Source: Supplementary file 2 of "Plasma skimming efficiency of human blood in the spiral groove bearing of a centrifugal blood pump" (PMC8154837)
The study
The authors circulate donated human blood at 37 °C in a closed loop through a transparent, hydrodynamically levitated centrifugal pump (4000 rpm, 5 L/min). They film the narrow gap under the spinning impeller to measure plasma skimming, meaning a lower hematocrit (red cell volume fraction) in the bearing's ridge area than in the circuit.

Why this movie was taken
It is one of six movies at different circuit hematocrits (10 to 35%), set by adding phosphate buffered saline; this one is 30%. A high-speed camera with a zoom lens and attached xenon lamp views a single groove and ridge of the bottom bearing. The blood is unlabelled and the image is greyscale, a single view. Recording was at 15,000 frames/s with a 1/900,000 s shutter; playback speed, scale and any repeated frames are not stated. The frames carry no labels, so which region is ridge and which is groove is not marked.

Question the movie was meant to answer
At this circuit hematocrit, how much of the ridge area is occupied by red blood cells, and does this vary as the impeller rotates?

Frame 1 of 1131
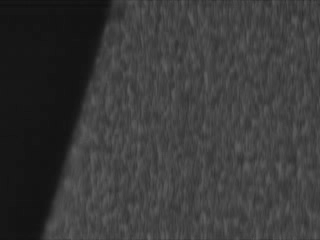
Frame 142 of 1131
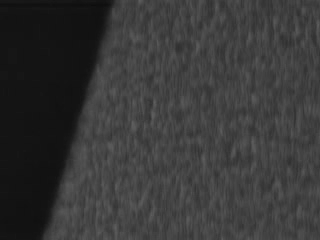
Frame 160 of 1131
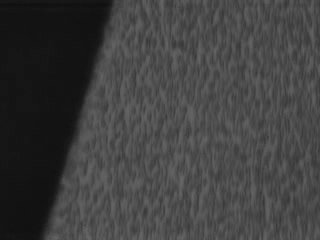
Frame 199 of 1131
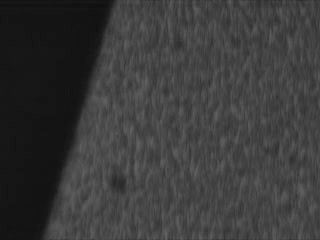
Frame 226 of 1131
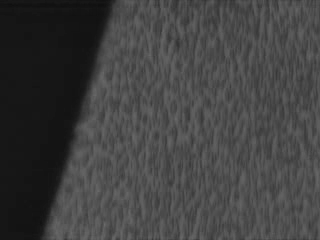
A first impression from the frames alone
Red cell content of the film probably pulses about six times per impeller turn, with a fixed, unequal pattern. Stretched red cells separate into streaks with pale plasma between them, then merge into dim mottling, about six times per 376 file frames. Strong clear phases come near 175/549/925 and 237/613/987; the dimmest states come near 79/457/831. Unequal strengths and spacings (about 53 to 72 frames) repeat in all three turns, which argues against random hematocrit fluctuation. The notes report the same profile in companion movies, where single cells at 10% crowd in and thin out. Inference: skimming is pulsatile within a turn, so a turn-averaged efficiency hides impeller angles at which many cells enter the high-shear film. Gap thickness was not measured; uneven reflection from the impeller could add a minor part.

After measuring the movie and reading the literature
Red cell crowding repeats with every impeller turn
In the thin blood film under a spinning pump impeller, the amount of red cells over one spot rises and falls in the same uneven pattern every turn, usually with five or six peaks; the source paper already plots this variation, and neither the paper nor these movies show its cause.

What cannot be tested comes first. There is no cell-free run, no gap record synchronised with the film and no visible vane. The cause is therefore open, and at 30% itself a change in hematocrit cannot be told from a change in film thickness.

What is seen is firm. Ridge brightness and texture in the 30% movie repeat every 376 file frames (r 0.98 and 0.96), and the reader's bright and dim frames recur in all three turns. The cells differ between turns, so the clip is not looped. Six maxima appear in 3 of 3 turns at moderate peak prominence, five or six at stricter settings. The six-per-turn term is the largest, at 41% of variance, but once- and twice-per-turn terms together hold 44%.

All five other movies keep the period and the profile. The number six is less general: 13 of 18 turns have exactly six brightness maxima and five have five, while once-per-turn dominates all three turns at 10%. Counting cells at 10%, six maxima appear in 3 of 3 turns.

The 10% movie shows that cells come and go. Counts fall from about 160 to about 5 at the same phase in 3 of 3 turns. The fall is about 5- to 55-fold across detectors, including filters for blurred cells, and brightness rises as cells vanish. Light alone cannot do this. Impeller-fixed shadows exist and may add up to about a third of the 30% swing.

Thickness is the serious rival. With interpolated mean gaps, a constant half-swing of 16-19 um would explain 20, 25, 30 and 35% without any change in film hematocrit, and model fits do not separate the two. At 10% this is less likely, because the gap would have to change many-fold and crowded and empty regions meet inside one frame. So pulsing hematocrit is inferred at 10-15% and undecided at 30%. Vanes (six), coupling magnets or face features could set the rhythm; tilt may add the slow terms.

The paper already plots occupancy against phase for all six hematocrits and calls the variation significant before averaging it. It does not count pulses, align the movies or give a cause. The nearest other opened paper plots occupancy over time and its text does not discuss impeller angle. Two earlier works remain unread. What is left as new is modest: one shared profile in 6 of 6 movies from one pump spot, still visible at 35% where occupancy is saturated.

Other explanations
1. Gap thickness alone, constant film hematocrit. About 0.4 as sole cause at 30%; about 0.1 at 10-15%. For: multiplicative and additive fits at 20-35% leave 4.0% and 3.2% of variance, which does not separate them. With assumed mean gaps of 39-56 um, interpolated from the paper's 25-60 um, a nearly constant half-swing of 16-19 um explains all four movies from 20 to 35%, and 23 um would be needed at 15% with an assumed 33 um. So the fall of max/min optical depth with hematocrit does not reject this rival. Against: at 10% it needs at least a 5- to 8-fold gap change by the most lenient detectors and more by the others, and sharp boundaries occur inside one field.
2. Illumination or impeller reflection as main cause: about 0.03. For: impeller-fixed shadows, including a dark slanted band also seen between sparse cells (main 689-691; 10% movie 91-93 and 465-467); plasma-only level at 10% varies by up to 8 grey levels (sd 1.6), correlates 0.60 with the 30% profile, and the 30% swing is about 20 levels. So a minor part, possibly up to about a third, may be optical; unresolved cells inflate this estimate. Against: cell counts and the contrast sign change.
3. Cells moving out of focus in depth: about 0.05 as main cause. Blurred-cell filters also fall, and brightness rises as cells vanish.
4. Random hematocrit fluctuation, or looped footage: under 0.01 each.
5. Coupling magnets or impeller face features, not vanes, as source of the six: about 0.3; not excluded.

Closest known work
Nearest: PMC8154837 (opened, the source). Same: occupancy against impeller phase for these very movies. Left as new: aligned profile shared by 6 of 6 movies, its harmonic content, cell counts, and the swing remaining where occupancy saturates.
PMC11345322 (opened, text read apart from the end of the reference list; figures not available): porcine blood, same occupancy method, occupancy plotted for 100 ms at 1% hematocrit; gap watched by three sensors. Keyword search found no phase, vane, pulsat or fluctuat, and reading found no account of variation with impeller angle.
PMC12960318 (opened, passages): another pump, impeller tilt and precession, blade-rate pressure modes; it reports negligible effect of the non-rotatory motion on the main flow field. No cells or thin film.
PMC6589295 (opened, passages): pulsatile flow and spiral-groove lift; no match to skimming.
Not opened: the 2016 bovine 1% paper (ref. 17 of the source) and the Murashige data, not returned by search. Either may show the pattern.

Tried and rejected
Looped footage (texture correlation): rejected. Illumination as main cause: rejected, minor part kept. Defocus as main cause (three thresholds, two blur filters): unlikely. Travelling wave over the ridge: no large delay at 30%. Gap against hematocrit at 20-35%: undecided, and a constant 16-19 um gap swing fits. My earlier argument that falling max/min optical depth rejects gap-only is withdrawn. Plasma-level correction: contaminated by the dark band and unresolved cells, used as a bound only. Exactly six peaks in every movie: rejected (13 of 18 turns). Matching movie phase point by point to the Fig. 3 axis: not done; shapes compared by eye only, and movies start at different phases (shifts 0-288 frames).

